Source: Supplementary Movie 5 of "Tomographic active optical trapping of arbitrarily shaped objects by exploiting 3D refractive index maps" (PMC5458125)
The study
The authors measure the 3D refractive index map of a sample, compute a 3D trapping-light pattern (1,064 nm laser) from that map, and test whether updating the pattern can control the sample. Samples are plastic particles, red blood cells and HT-29 cells.

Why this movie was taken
It tests a cell with a roughly spherical outline but an uneven interior. One live, trypsin-detached HT-29 cell (human colorectal adenocarcinoma line) is held in culture medium between coverslips while the light pattern is changed. There is no stain: colours show refractive index (bar, 1.34 to 1.39), measured with 532 nm light. The paper calls some internal features subcellular organelles without identifying them. Single panel, a semi-transparent 3D rendering with X, Y and Z axes (numbers probably µm; no unit visible). The drawn axes and grid differ between first and last frames, so the viewpoint may change; judge motion against them. Tomograms were acquired at 100 Hz; no clock is printed and the interval between movie frames is not stated. The trapping light is not shown.

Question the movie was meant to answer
How do the position and orientation of the cell behave when the trapping-light pattern is changed?

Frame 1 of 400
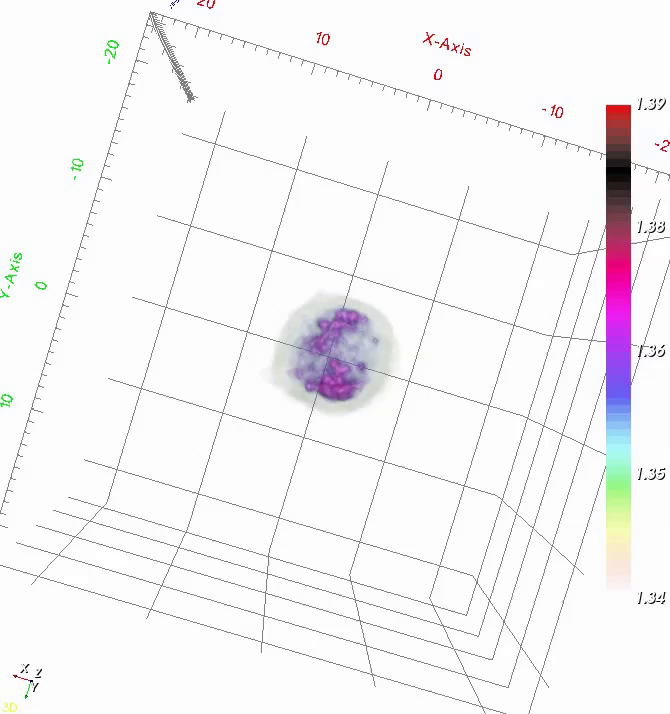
The system is a single live HT-29 cell, an epithelial cancer cell taken off its substrate. Trypsin cuts the surface proteins that anchor such cells, and tension in the actin-myosin cortex then normally pulls them into a ball. That is the shape here: a nearly round body, about 10 to 15 µm across if the axes are in µm, with a slight bulge on one flank that may be a small bleb.

Contrast comes from refractive index, which mainly tracks how concentrated protein, lipid and other dry mass are. A dilute, pale outer zone surrounds a denser interior, where granular material at about 1.36 to 1.37 gathers into two main groups: an elongated, beaded chain and a more compact clump on the opposite side. Lipid droplets, other organelles or nuclear material could all contribute; index alone cannot identify them.

This unevenness matters because the trapping light draws higher-index material toward bright regions. A uniform sphere would offer little for a light pattern to twist, whereas lopsided dense clusters can give it a handle for torque. The experiment asks whether the cell follows an updated pattern in position and orientation. One frame cannot show motion or trapping, but the two clusters give internal landmarks for following rotation against the drawn axes.

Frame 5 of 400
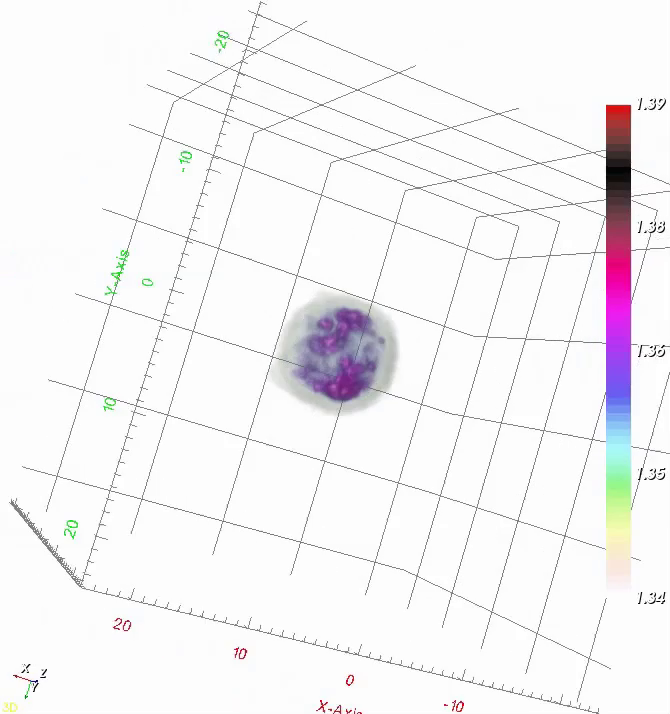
The cell shows no clear response of its own here. The viewpoint starts to swing after the first two frames, and the axes and grid tilt along with the cell's internal landmarks, so the changed appearance is best explained as the same cell seen from another side. A small real rotation hidden within that swing can't be excluded.

The new angle does show how the dense material is arranged in depth. The beaded chain opens into a rounded granule beside a larger curved mass, so its continuous look was partly overlap in projection. The compact clump stays dense on the opposite side, and a small granule now appears closer to the edge of the dense interior, as expected for an off-centre body. The flank bulge is less conspicuous, so it is probably a local protrusion turning out of profile; this view gives no reason to think it retracted.

The two groups remain separated across a paler interior, an uneven mass distribution that could still give the trap a handle for torque.

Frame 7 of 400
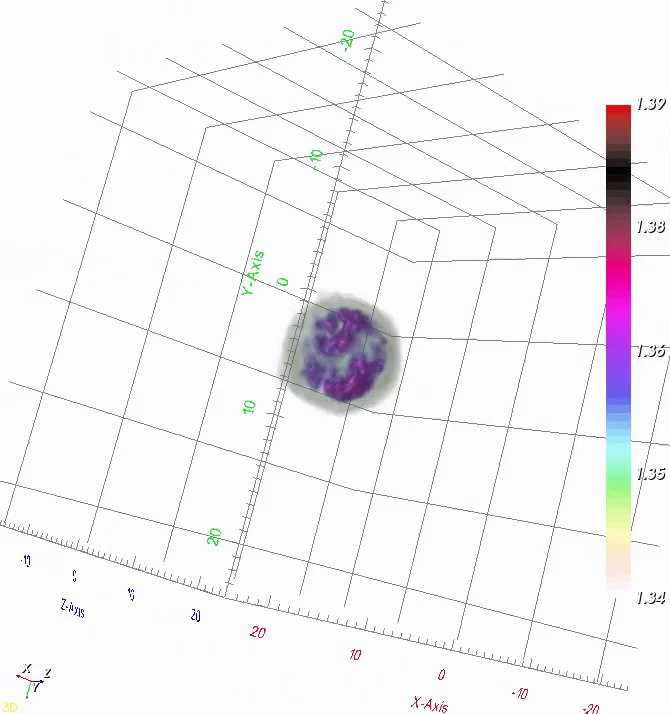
The cell still shows no response that can be told apart from the viewpoint, which keeps swinging about roughly the Y axis. The dense bodies shift together as the axes turn, as expected for a cell keeping its internal arrangement, though a small real rotation could still be hidden.

From this side, the compact clump proves to be a curved band along the border of the dense interior, with a paler gap dividing it from a weaker patch. The opposite group hooks around a small pale pocket. Much of the dense material therefore seems to lie around a more dilute centre, perhaps as organelles packed around the nucleus or as dense material within it; index alone cannot decide.

The outer zone looks darker all round, more likely from render shading than from a sudden gain in dry mass. Its width is similar, giving no sign of swelling or shrinkage.

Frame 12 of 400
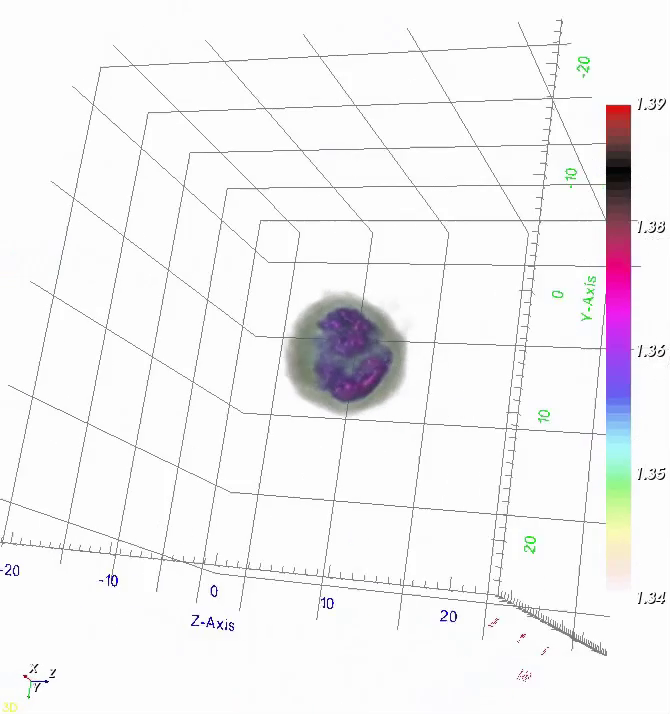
The cell shows no turn or shift that can be told apart from the viewpoint, which keeps turning about roughly Y until it faces nearly along X. The dense bodies shift smoothly with the axes, but a redrawn single tomogram would do the same, so nothing here can yet be credited to the trapping light or to stable holding.

The outline stays nearly round from this side too, as expected if cortical tension rounds the detached cell in all directions. The dense interior is less symmetric: it looks narrower along Z than along Y and sits toward the higher-Z side, leaving a thicker dilute zone opposite. An off-centre core like this could give the trap a lever for torque that the outline alone lacks.

The hooked group now projects as a compact lobe facing the curved band, and their pale separation has become a narrow cleft, probably by overlap rather than organelle movement. That weakens the earlier picture of dense material enclosing a dilute centre; two separate masses joined by weaker material fit at least as well.

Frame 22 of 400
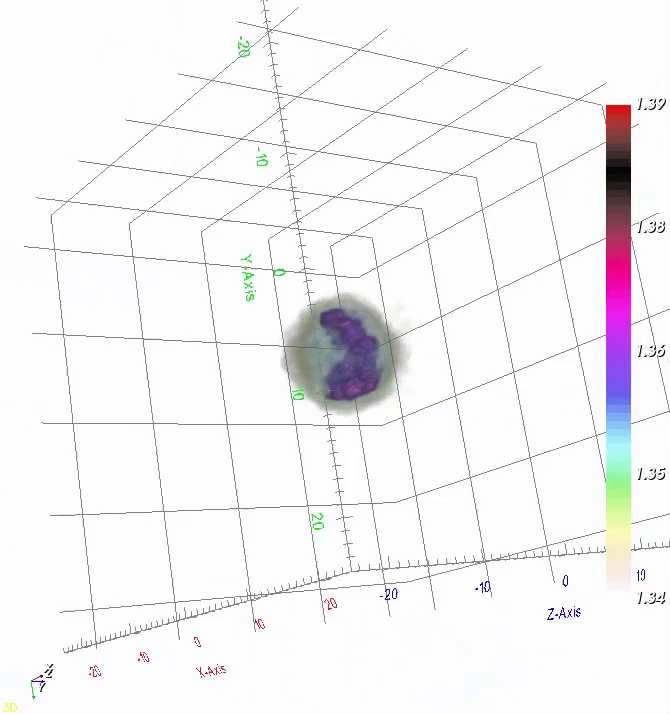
The cell still shows no turn or shift of its own. The viewpoint swings past the X-facing view to an oblique one, and the dense masses change profile smoothly with the axes. That fits unchanged contents seen from another side, but is no test of whether the cell is being held still.

From this angle, the two dense masses form a continuous crescent toward the higher-X, higher-Z side, curving around a paler pocket of about 1.35 that is open on the other side. That revises my last note: the material does border a more dilute region, but as a one-sided cap rather than a full shell. In other human cell lines the nucleoplasm has a slightly lower index than the cytoplasm (PMC7732746), so the pocket could be a nucleus with organelles crowded beside it, though this is a guess without a nuclear marker.

The round outline hides a strongly one-sided mass distribution, which should give a matching light pattern a preferred orientation to hold.

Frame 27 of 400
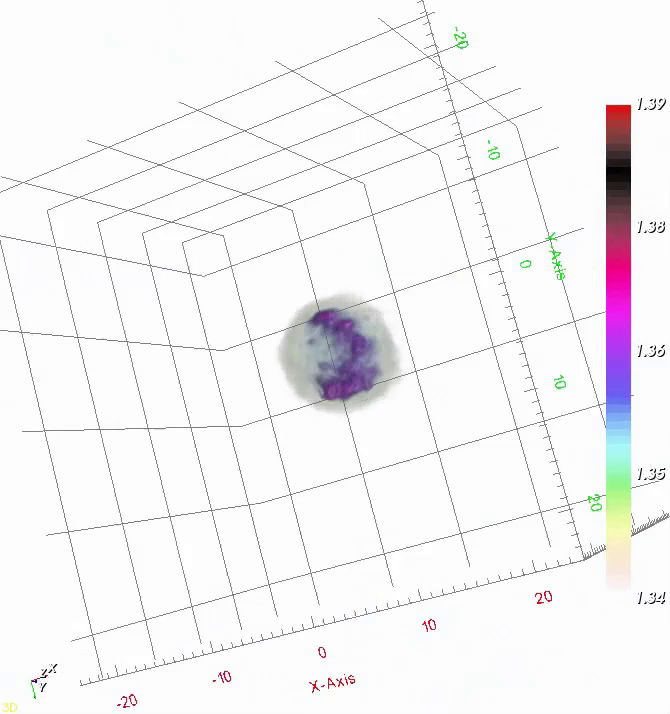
The cell again shows no turn or shift that can be told apart from the viewpoint, which swings from the oblique side toward a view closer to along Z. The dense bodies change profile steadily with the axes, so no turn can be credited to the trapping light, though a small one could be hidden.

Seen this way, the crescent thins into a beaded arc along the lower-Y and higher-X sides, linked by weaker granular material to the compact clump on the higher-Y side. The solid crescent of my last note was therefore partly overlap in depth. The paler pocket stays open toward lower X but contains small isolated granules, or has them in front of or behind it. If it is the nucleus, these could be nucleoli or cytoplasmic organelles overlapping it.

The outer zone lightens again as the view turns while its width stays similar, which supports shading over any change in dry mass.

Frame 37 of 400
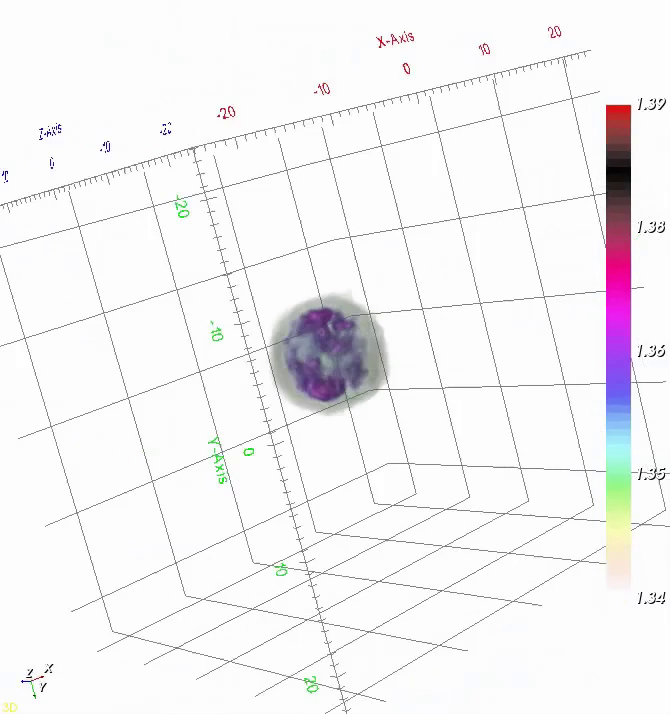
The cell shows no turn or shift of its own. The viewpoint swings through a nearly Z-facing view and out to the opposite oblique side, and the dense bodies drift across the interior smoothly along with it, so nothing here needs a turn driven by the trap.

The beaded arc has broadened into patches across the whole dense interior, with only small paler gaps between them. This is what a one-sided, curved cap should do when it turns from edge-on to face-on: it now overlaps the dilute pocket. That supports the cap picture and suggests it is a patchy layer of separate dense bodies, probably crowded organelles, rather than one solid mass. A sudden spread of organelles is a less likely reading.

The flank bulge shows again in profile during the Z-facing part of the swing, then fades as the view turns on. It is therefore a real local feature of the cell's 3D outline, though redrawing the cell from new sides cannot tell whether it lasts.

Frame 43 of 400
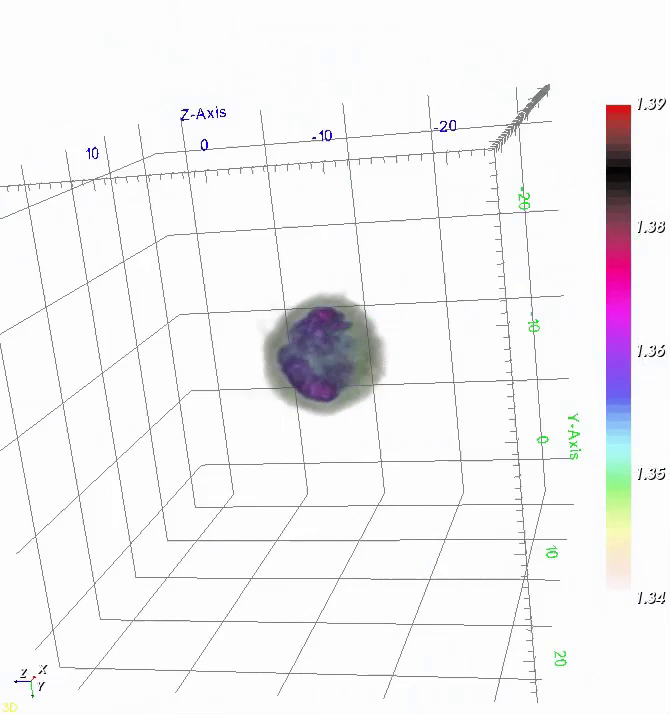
The cell shows no turn or shift that can be told apart from the viewpoint, which swings on about Y until it looks nearly along X from the lower-X side, roughly opposite the earlier X-facing view. The dense bodies turn smoothly with the axes. A small turn driven by the trap could still be hidden.

From this side the scattered patches close up again into a crescent on the higher-Z side, with its densest ends at the lower-Y and higher-Y poles and a paler region opening toward lower Z. Seeing the same off-centre core, with a thicker dilute zone at lower Z, from both sides supports a real one-sided arrangement in three dimensions, with no need for organelles to have spread and regrouped. The pale region still fits a nucleus with organelles crowded to one side, but remains unidentified.

The outer zone darkens again in this X-facing view without obvious widening, further evidence that its tone follows viewing direction rather than dry mass.

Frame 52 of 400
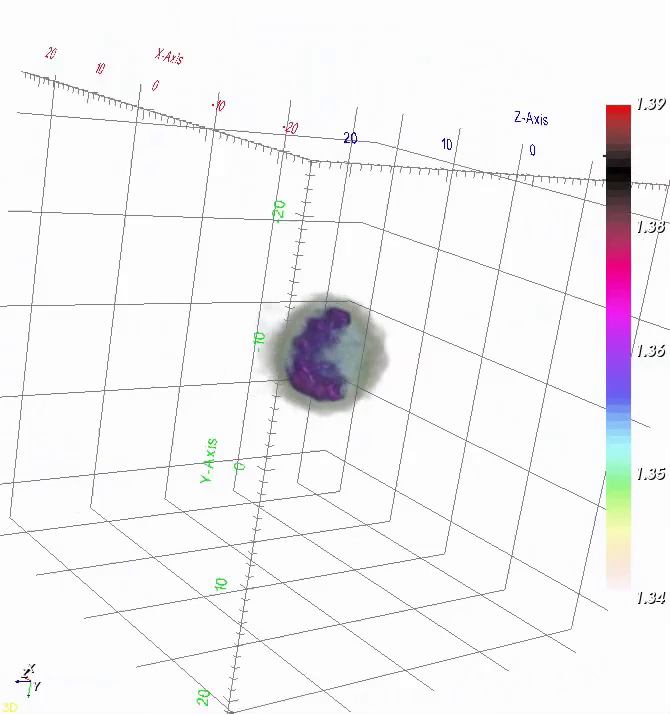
The cell shows no turn or shift that can be told apart from the viewpoint, which turns on about Y to face it from its lower-X, higher-Z side. The dense bodies change profile smoothly with the axes. A small turn driven by the trap remains possible.

The dense material closes into a sharp crescent on the higher-X, higher-Z side, thickest at its higher-Y end and ending in a rounded knob at the lower-Y end. An earlier view from the opposite oblique side placed the crescent on this same side. Two opposite views agreeing is good evidence for where the cap lies in the cell, but not that the cell stayed still, since one tomogram redrawn from both sides would agree just as well.

The pocket at about 1.35 now looks smooth, with few distinct granules. The isolated ones seen there earlier were therefore probably cytoplasmic bodies in front of or behind it. A fairly uniform, dilute body with organelles crowded to one side still fits a nucleus, though nothing here identifies it.

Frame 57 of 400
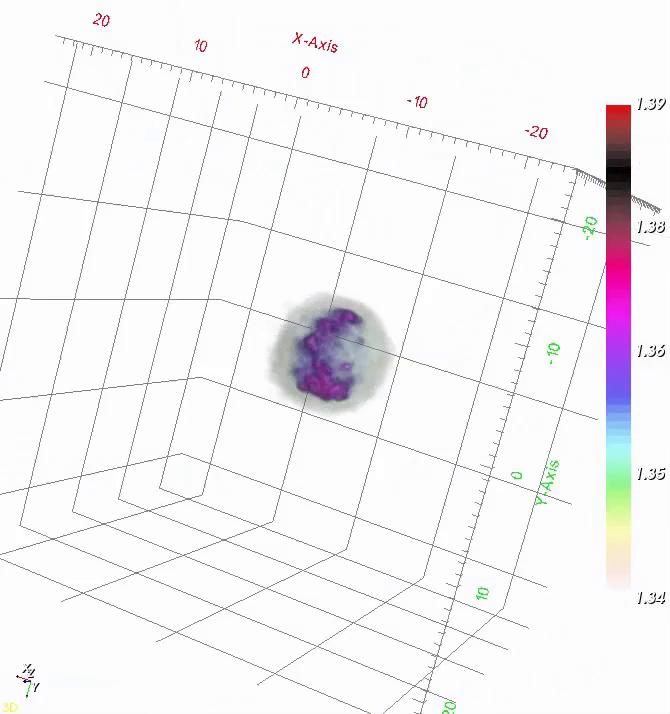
The cell shows no turn or shift that can be told apart from the viewpoint, which swings about Y toward a view closer to along Z. The dense bodies change profile with the axes. A small turn driven by the trap could still be hidden.

The solid crescent loosens into a beaded arc along the lower-Y and higher-X sides, joined by weaker material to the compact clump at higher Y. An earlier near-Z view from the opposite side showed much the same layout, as expected of one 3D arrangement seen from front and back. There is no sign of large organelle movement, though the repeat would not reveal it if a single tomogram is being redrawn.

Small granules separate from the crescent's inner edge and now project over the paler pocket. Because they shift against it as the view turns, they probably lie at another depth, which favours cytoplasmic organelles over nucleoli if the pocket is a nucleus.

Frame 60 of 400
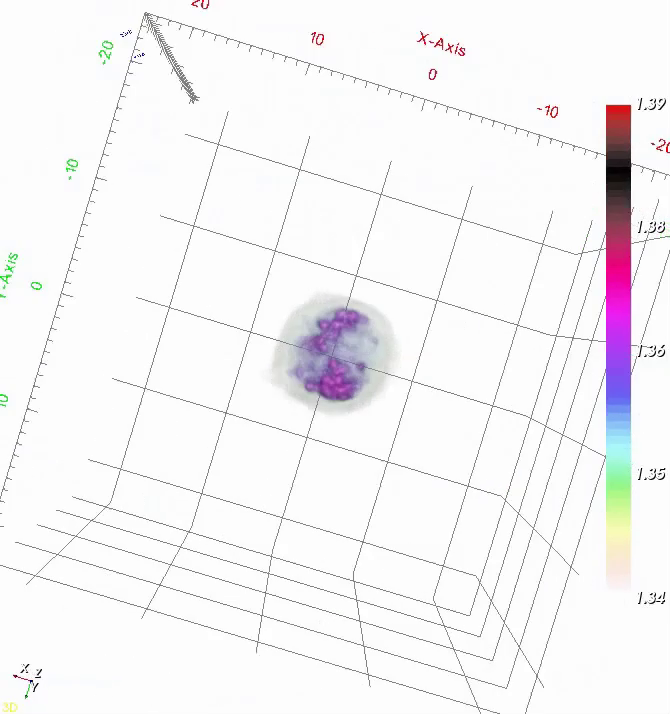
The cell shows no turn or shift of its own. The viewpoint swings about Y until it faces the cell nearly along Z, and the dense bodies change profile with the axes. A small turn driven by the trap could still be hidden.

The arc opens into a beaded chain on the lower-Y side and a compact clump at higher Y, with a paler gap and weaker material between them. This reproduces the two-group layout of the first frame almost exactly, down to individual granules. A live, loosely held cell imaged anew would hardly repeat so closely, so the circuit is probably one tomogram redrawn from all sides: good for mapping the cell, silent on whether it stayed still. The chain and clump drift toward lower X, while faint granules emerge toward higher X. Such opposite shifts are expected of bodies at different depths, so the continuous arc was partly overlap, with no need for the cap to break apart.

The flank bulge returns to profile on the higher-X side with the same shape and place, as it would in the same tomogram.

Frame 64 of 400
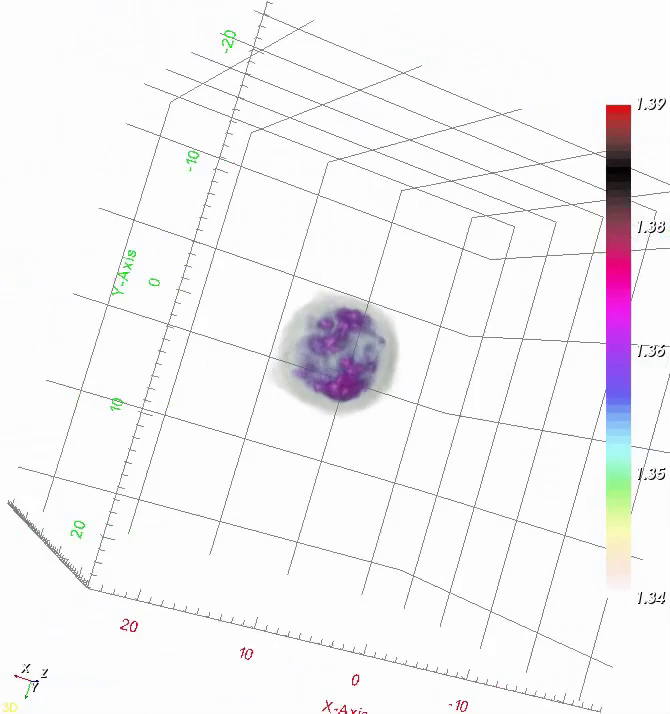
The cell still gives no sign of being turned or shifted by the trap. The viewpoint swings on about Y, and the dense bodies follow the axes: the lower-Y chain opens into a rounded granule beside a larger curved mass, while the higher-Y clump stays dense. The same opening appeared early in the movie, so after about one circuit the cell presents the same internal landmarks in the same order, with the same fine detail.

That match could come from a cell held still with its organelles in place, but one stored tomogram redrawn on each pass explains such exact repetition more simply. The swing therefore shows the cell's 3D structure, not its stability over time.

Near the lower-X border, a small ring with a paler middle comes into view. It could be a vesicle with dilute contents, or just granules overlapping around a gap; index alone cannot decide.

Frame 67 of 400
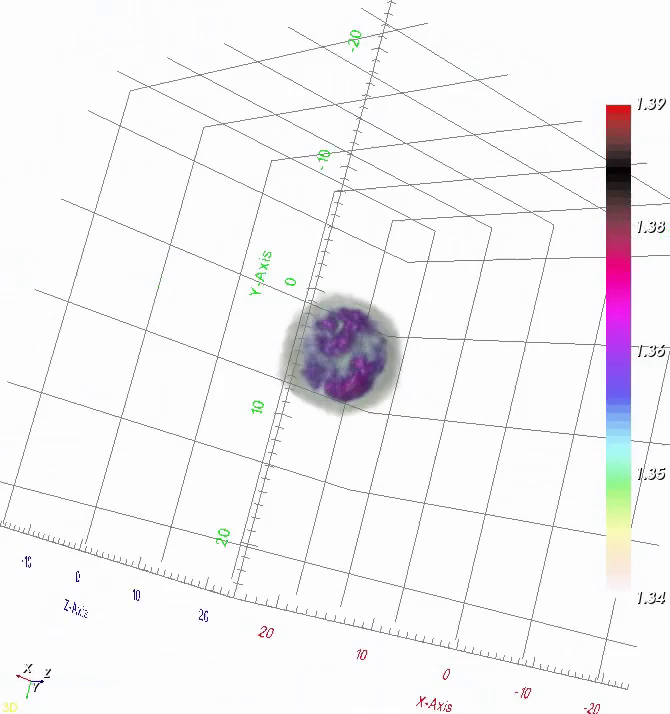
The cell still shows no turn or shift that can be credited to the trap. The viewpoint swings on about Y, and the dense bodies turn with the axes. The lower-Y group hooks around a small pale pocket, while the higher-Y clump draws out into a curved band, split by a pale gap from a weaker patch on the higher-X side. The first circuit showed this same layout at a similar angle, so it fits unchanged organelle positions, or more simply the same tomogram drawn again.

The small ring near the lower-X border has lost its shape and merges with granular material there. A round vesicle with dilute contents should look ring-like from many angles unless something covers it, so my vesicle suggestion is weaker and granules overlapping around a gap are more likely.

The flank bulge turns out of profile again, as a local protrusion should when seen from another side.

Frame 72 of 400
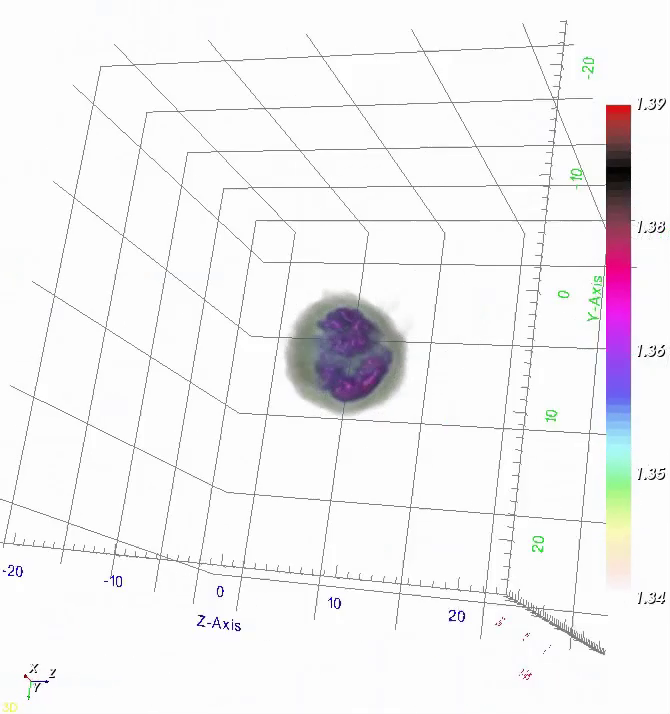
The cell still shows no turn or shift that can be credited to the trap. The viewpoint swings steadily about Y until it looks nearly along X, and the dense bodies change profile with it. The lower-Y group closes into a compact lobe, while the higher-Y band and its weaker neighbour form a shallow cup facing it across a narrow cleft. The first X-facing view had the same arrangement, again as expected from unchanged contents or a redrawn tomogram.

The core again looks narrow along Z and sits toward higher Z, by somewhat under 1 axis unit, leaving more dilute cytoplasm at lower Z. If Z is the optical axis, limited-angle tomography usually stretches objects along it (PMC3500303), so the narrowness is probably real.

Faint wisps show just outside the lower-Y, higher-Z edge. They could be thin surface protrusions, but weak reconstruction noise is at least as likely. The first X-facing view had the same wisps in the same place. A noise pattern would not normally recur in a new measurement, so their exact return is another hint that one tomogram is being redrawn.

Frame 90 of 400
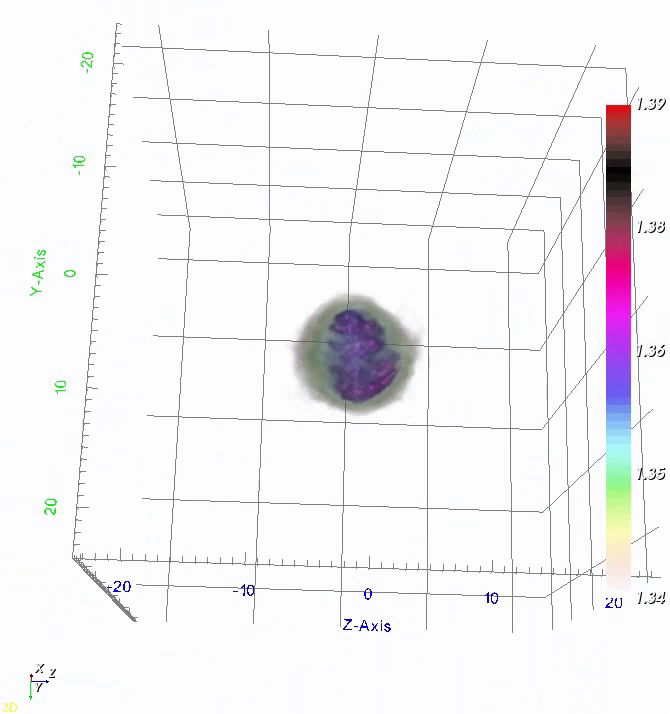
The cell shows its first change that the viewpoint cannot explain. After the last swing ends facing nearly along X, the axes stay fixed and the dense bodies stay almost unchanged for most of the interval. Then, at the end, the cell moves in two steps: a faint first one of about 0.2 axis unit, and a clear second one that carries it about 0.7 unit farther toward higher Z. With the second step both dense groups change together: the lower-Y lobe becomes slimmer, and the higher-Y band loses its compact cup shape and frays toward higher Z. The core also leans less toward higher Z relative to the outline.

A shift with a small turn, mostly out of the view plane, is the likeliest reading, perhaps the first response to the trapping pattern, though the light is not shown. Local organelle movement would less easily reshape both groups at once, but a noisier new tomogram could contribute. The preceding stillness may be one held tomogram, so it does not prove stable trapping.

Haze appears at the lower-Z edge with the first, faint step, and the wisps change with the second. Varying from one new tomogram to the next, they look more like reconstruction noise than surface protrusions.

